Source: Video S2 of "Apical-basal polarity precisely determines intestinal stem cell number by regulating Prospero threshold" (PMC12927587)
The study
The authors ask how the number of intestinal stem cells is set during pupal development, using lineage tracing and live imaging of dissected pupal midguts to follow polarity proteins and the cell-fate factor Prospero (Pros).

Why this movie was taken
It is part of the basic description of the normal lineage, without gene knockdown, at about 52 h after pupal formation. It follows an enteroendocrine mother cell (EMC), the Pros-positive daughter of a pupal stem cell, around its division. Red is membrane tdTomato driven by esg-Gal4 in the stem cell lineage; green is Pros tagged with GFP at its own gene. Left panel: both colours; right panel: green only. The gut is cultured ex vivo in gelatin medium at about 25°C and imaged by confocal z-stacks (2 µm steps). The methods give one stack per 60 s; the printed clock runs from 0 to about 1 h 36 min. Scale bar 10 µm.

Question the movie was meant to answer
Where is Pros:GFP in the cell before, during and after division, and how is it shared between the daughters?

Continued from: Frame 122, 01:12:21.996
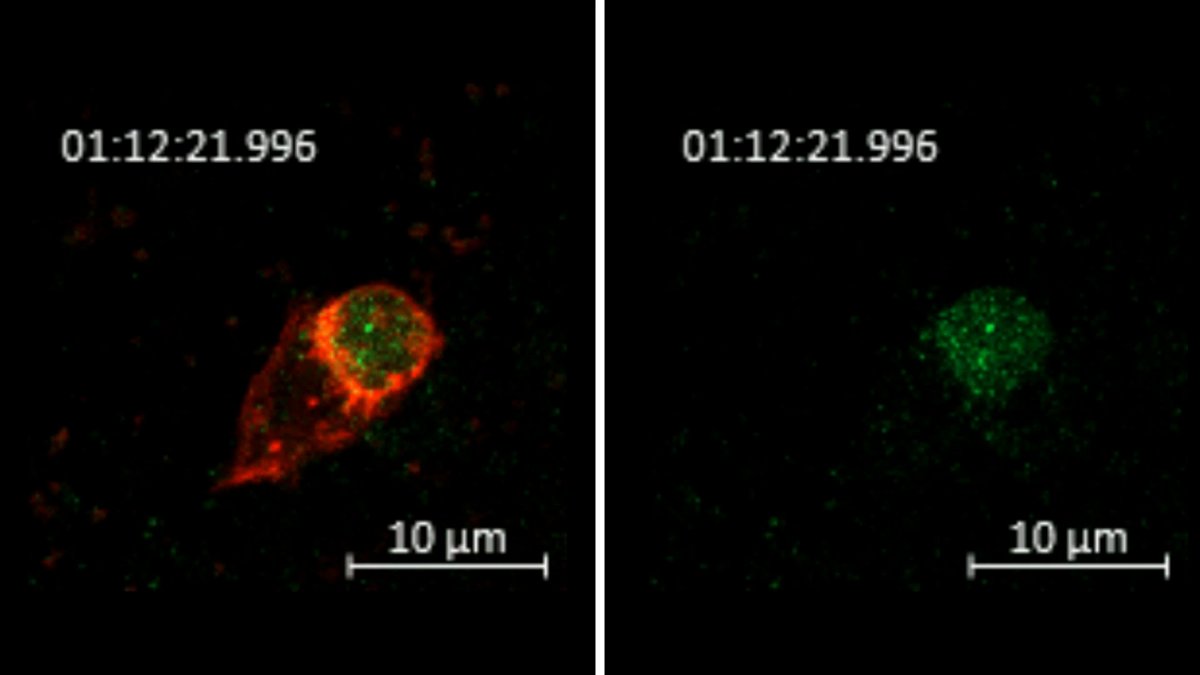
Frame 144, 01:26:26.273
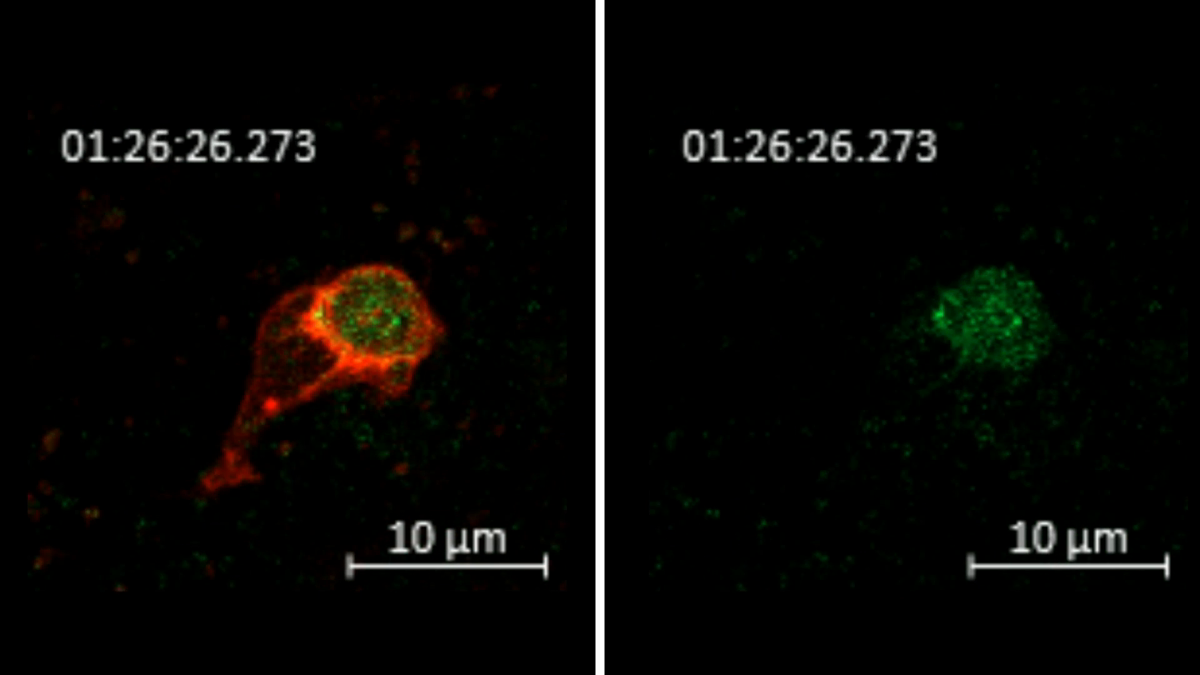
The EMC is still in mitosis, and Pros stays spread through the rounded cell; between 84 and 86 min it may be starting to separate its chromosomes. The cell is close to spherical until about 78 min, then becomes slightly oval, about 6 by 5 µm. A Pros-rich focus near its centre is present in every image from 74 to 84 min, three to four times brighter than its surroundings and drawn into a short bar at 84 min, so it is a real residual pool on chromatin or in a condensate rather than noise. At 86 min that central focus is gone, and weaker spots lie near the neighbour-facing and far sides, almost 4 µm apart. This could be early anaphase, but spots also appeared at the neighbour-facing edge at 74, 76 and 80 min, so the focus need not have split in two. No furrow is visible, and a small membrane-bounded bulge at the cell's edge is probably a bleb or fold.

Pros still forms no lasting cortical crescent, which supports sharing through the cytoplasm. The neighbour narrows into a stalk ending in a spread foot, stays attached, and remains without nuclear Pros.

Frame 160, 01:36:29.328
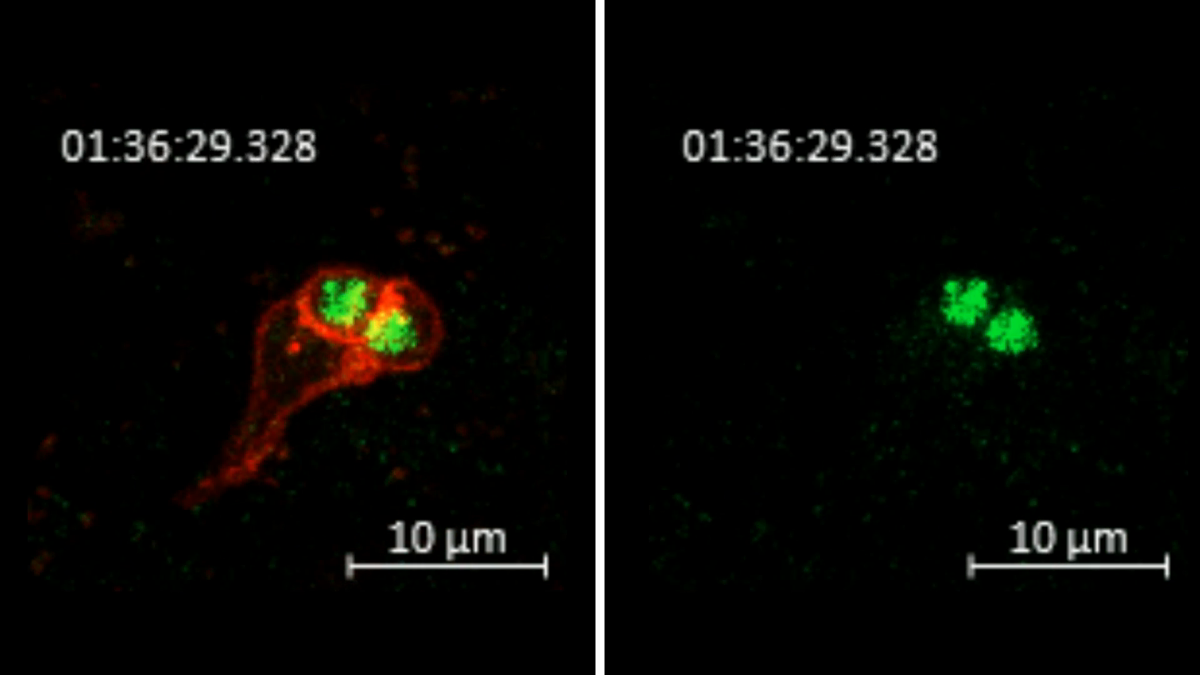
The EMC divides, and both daughters take Pros back into a nucleus in similar amounts. The cell lengthens by 88 min, a furrow pinches it by 90 min, and membrane separates two similar-sized daughters by 92 min. This makes anaphase around 86 to 88 min likely, although complete abscission cannot be seen. The division axis lies roughly across the neighbour's long axis, so both daughters end up beside it.

Pros is still mostly diffuse at 92 min, when the daughter nearer the neighbour holds a few bright foci and about 1.3 times the signal of the other. By 94 min Pros fills a clumpy mass in each, and by 96 min the masses are brighter, about 2.5 µm across, near the new interface and within about 5% of each other in summed signal. The early foci therefore did not predict a lasting bias. Re-forming envelopes probably import the dispersed Pros, which rebinds chromatin. The displayed total rises by almost half in these four minutes, probably because compact signal shows up better in a projection than dim, diffuse signal; some new synthesis cannot be excluded.

With no stable cortical crescent, Pros appears to be shared through the cytoplasm, giving both daughters the factor that promotes enteroendocrine fate. Their hormone identity is not shown. The neighbour keeps contact with the new pair and still lacks nuclear Pros, consistent with its being the stem cell sister.

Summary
In the pupal midgut, a Pros-positive enteroendocrine mother cell (EMC) divides to yield two Pros-positive cells, here while attached to a neighbour without nuclear Pros, probably its stem cell sister. For about 60 min the EMC stayed in interphase. It extended and withdrew thin processes and sheets, probably by actin turnover, while Pros remained in one bounded domain, most likely the nucleus, that changed shape with the cell. In the first 20 min this domain doubled in projected area and its summed signal rose about 1.8-fold, then levelled off.

From 60 to 64 min the EMC retracted and rounded, and Pros spread through the whole cell, as expected when the nuclear envelope opens. Pros stayed diffuse for over 20 min, apart from a small focus. The cell lengthened by 88 min, furrowed by 90 min and was partitioned by 92 min. By 94 min Pros was reaccumulating in both daughters, and by 96 min it filled two compact masses, probably re-formed nuclei that had imported it. The neighbour never gained nuclear Pros and stayed in contact throughout.

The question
The movie answers this clearly for one cell. Pros is confined to the probable nucleus before division (0 to 60 min, for example 18 and 40 min), disperses through the rounded cell during mitosis (64 to 86 min, for example 72 min), and returns to both daughters in nearly equal amounts (within about 5% at 94 to 96 min, after a brief 1.3-fold difference at 92 min). No lasting cortical crescent forms, so Pros appears to be shared symmetrically through the cytoplasm. A crescent would probably have been visible: in another recording from this study, a Pros-low cell shows one as it divides beside an EMC whose Pros is diffuse.

Equality is measured on projected, display-scaled images of one division, and new synthesis after division cannot be excluded. Without a DNA marker, nuclear position is inferred. The movie does not show how the EMC first acquired Pros or the daughters' final fates.

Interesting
Part of the Pros pool resists dispersal: a focus three to four times brighter than the diffuse pool stays in every image from 62 to 84 min. In fly neural precursors, Pros has been reported to be retained on mitotic chromosomes by phase separation, and something similar could help preserve fate here. Confidence is low, because the EMC in the other recording shows no such lasting focus. Imaging more EMCs with histone and HP1 markers, plus photobleaching, would test it.

Pros stays dispersed for 26 to 28 min before furrowing, and refills both nuclei about 4 min later. The other EMC takes about 26 min and 5 min, so this timing is not peculiar to one cell. It seems long for a small fly cell. EMCs may have a slow metaphase, or culture and light, which both recordings share, may delay it. Compare EMCs with stem cells at lower light, with spindle and cyclin B markers.

The neighbour narrows into a stalk yet cups the mitotic EMC, which divides roughly across the neighbour's long axis, so both daughters end up beside it. The contact could permit signalling such as Notch. It does not set one fixed division axis, because the other EMC, joined to its neighbour by a thin strand, divides in line with it. Label E-cadherin and the spindle, measure division angles in many pairs, then reduce adhesion or ablate the neighbour.

